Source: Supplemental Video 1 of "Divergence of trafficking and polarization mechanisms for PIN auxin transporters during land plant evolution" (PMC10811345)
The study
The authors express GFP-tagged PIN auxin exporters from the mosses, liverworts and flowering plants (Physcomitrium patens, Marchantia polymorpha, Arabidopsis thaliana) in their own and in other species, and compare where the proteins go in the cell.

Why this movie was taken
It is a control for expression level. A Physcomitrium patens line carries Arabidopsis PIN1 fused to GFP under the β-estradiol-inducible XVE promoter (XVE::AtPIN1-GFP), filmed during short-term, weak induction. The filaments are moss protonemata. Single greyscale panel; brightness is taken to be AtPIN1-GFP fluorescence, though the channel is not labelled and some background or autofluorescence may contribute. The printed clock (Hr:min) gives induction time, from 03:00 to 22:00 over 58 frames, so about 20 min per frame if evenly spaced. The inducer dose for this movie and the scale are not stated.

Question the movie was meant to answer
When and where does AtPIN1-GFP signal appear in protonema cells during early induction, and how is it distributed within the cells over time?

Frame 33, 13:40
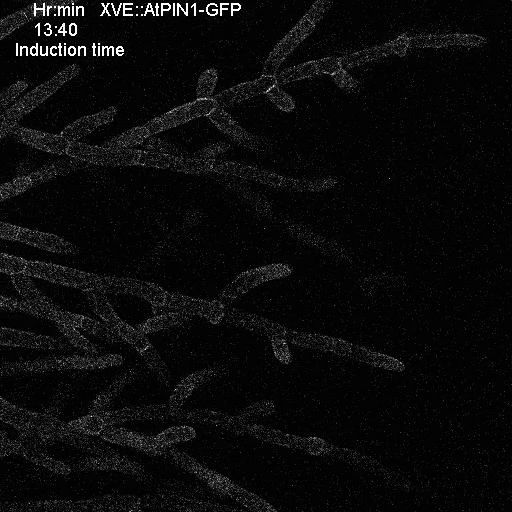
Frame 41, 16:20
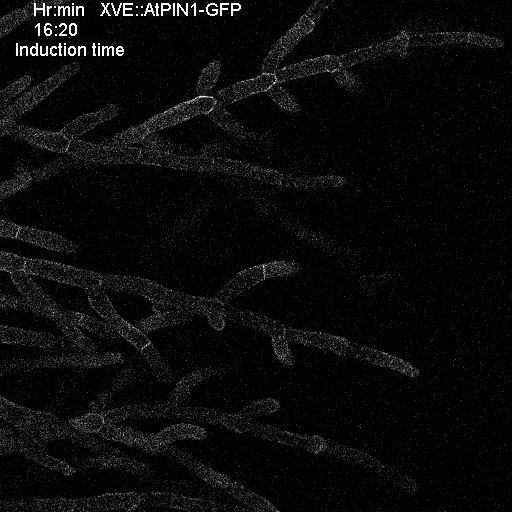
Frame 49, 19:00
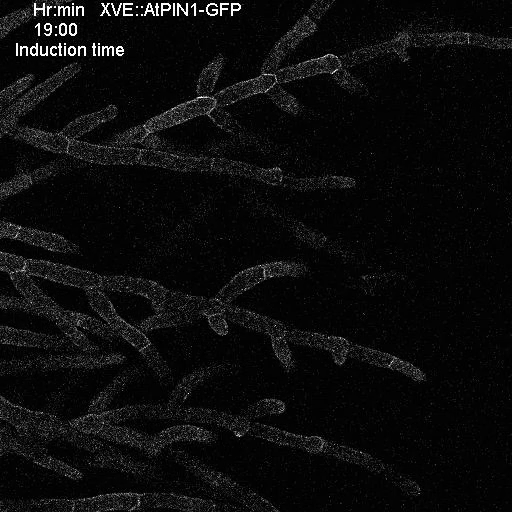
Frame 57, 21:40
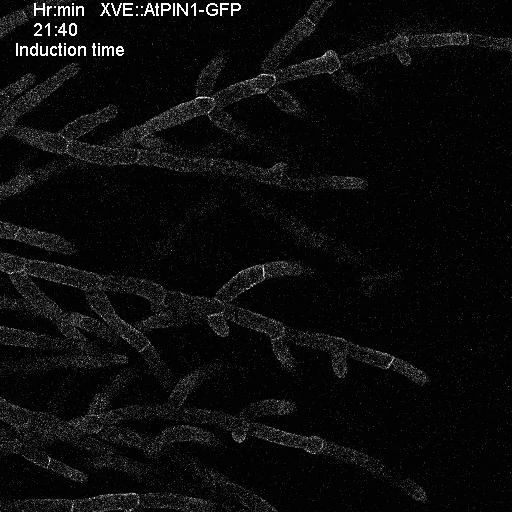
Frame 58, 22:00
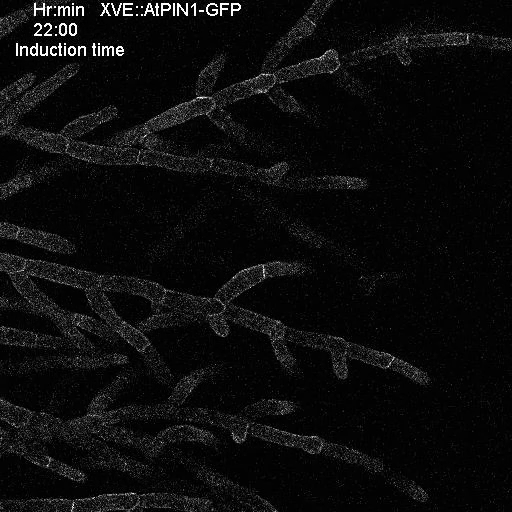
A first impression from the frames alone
AtPIN1-GFP marks an outer edge for hours before a branch swells there. Seen: one patch of outer surface stays several times brighter than the flank of the same cell from about 17:00 to 20:00 while its outline hardly moves. It then swells into a dome with a bright rim by 20:40 to 22:00. The uppermost filament's third cell shows the same order. A free edge has one plasma membrane, so paired membranes cannot explain it. Inference: the foreign PIN rides on, or is retained at, a secretory domain set up before visible outgrowth, so it could act as an early marker of branch-site choice. Curvature or an initial already bulging along the optical axis remains possible.

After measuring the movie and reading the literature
Auxin exporter brightens swollen moss cell ends before branching
In moss threads making a flowering-plant auxin exporter, the protein brightened before visible swelling at four of six scorable branch sites, but the two swollen cell-end shoulders that never branched in the film brightened too, so it is not shown to mark where a branch will form.

The tests that would decide this cannot be run: the movie has one optical plane, no inert membrane marker and no secretion or ROP marker, and the paper has no second movie. The control that could be run came out against a branch marker. One swollen cell end in the lower filament never branches in the film, yet both of its shoulders pass 1.5 times the flank brightness, and one stays above 2 from frame 36. It is a single cell end, it might have branched later, and part of its ratio is a dimming flank.

What is seen? Moss filaments branch from the distal shoulder of cells behind the tip, and AtPIN1-GFP does form bright patches there on free edges. At the reader's main site the rim climbs from 22 to 71 grey levels between frames 35 and 45 while the flank stays at 20-27. It then forms the dome apex. A site I added in the middle filament rises from 34 to 131, entirely before the focus step at frame 33. The uppermost filament's patch appears largely after that step, so it is weaker evidence.

Does brightness come first? At 1.5 times the flank, it precedes 2 px of swelling at 4 of 6 scorable branch sites, by about 3-5 h; one of the four is weak and fluctuating, and one swelling onset was read from the trace because the automatic rule failed. Two sites show no lead. At twice the flank only 2 of 6 lead, by 2-5 frames, and at the main site the lead over the first 1 px of swelling is one frame or none. Nor is the outline still until 20:00: the edge moves almost 6 px after 17:00, and the cell end was already 2-3 px proud.

What is untested is the cause. Curvature or an unseen bulge explains the control shoulders well. A growth domain is plausible: ROP4, RopGEF4 and RopGAP1 label future branch sites before bulging in this moss (PMC10625565). PIN specificity has no support; in Supplemental Figure 7 the dye FM4-64 is brightest at the tip and cross-wall.

The source paper does not report the pattern. It cites this movie for unchanged, non-polar localization, and its plots follow tips. Figures 3-6 and Supplemental Figure 7 were viewed.

What remains new is small: a nominally non-polar foreign PIN is uneven on swollen cell ends, sometimes before branching. It is a caution for 'evenly distributed', not evidence of branch-site choice.

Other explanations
1) Curvature, focus, or a bulge already rising along the optical axis. For: A stood 2-3 px proud; both control shoulders, swollen but unbranched, brighten; control ratio 2.85 arises from flank dimming. Against: A and C rims rise while their own flanks do not fall. Sufficient alone: about 40%.
2) General polarity/secretory domain carrying any membrane cargo. For: ROP precedent. Against: no marker here. About 35-45%, may coexist with 1.
3) Focus step at f33. For: most of B's rise follows it. Against: C rises before it; A's rise runs 15 frames beyond it. About 5% at A and C, 40% at B.
4) Paired membranes. Against: free edges. About 3%.
5) Induction alone. For: C and B flanks brighten too. Against: A's flank stays 20-28. About 5%.
6) PIN-specific retention. For: PpPINA is tip-polar. Against: AtPIN1 flat at tips, 25/25; FM4-64 tip-bright. About 10%.
7) The control cell end was itself about to branch after the film: possible, would rescue specificity; untestable.

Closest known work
Nearest, opened: PMC10625565. In P. patens pre-branching subapical cells ROP4, RopGEF4 and RopGAP1 label the future branching site before bulge initiation. Same: moss, distal-shoulder site, order. Differs: native polarity proteins, not a foreign transporter. Left as new: only that AtPIN1-GFP can be locally brighter there before visible swelling, at 4 of 6 sites and without branch specificity.
PMC10811345 (source, opened): AtPIN1 called non-polar; AtPIN2-GFP polar at initial root-hair tips (Fig 4C), already bulged and in its own species.
PMC10259512 (opened): PINA-EGFP apical in tip cells, CNIH2-dependent; branch position altered in cnih1. Passages read do not show PIN at branch sites.
PMC12630451 (opened by keyword, no match).
PMC4251699, PMC7496891, PMC6432664: search results only, not opened.

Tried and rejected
My first draft leaned on absolute rim rise to separate A and C from controls; a check rejects that for A (control rims 66-74 v 62-71). A universal lead rejected (D, H). 'Hours before' at 2x rejected: A 0-1 frame before +1 px and 4-5 before +2 px, C 2 frames. 'Outline hardly moves to 20:00' rejected. Single-axis tracker with unequal windows replaced by equal 4-px windows (26) and onset rules at three edge thresholds (38). C's automatic swelling onset unstable, read from trace. Crops missed two branches (12), redone (18). F/G unscorable. Tests needed but impossible here: inert membrane marker, z-stack, exocyst/ROP marker, blind prediction, a second movie. Ten searches found no heterologous PIN at moss branch sites.

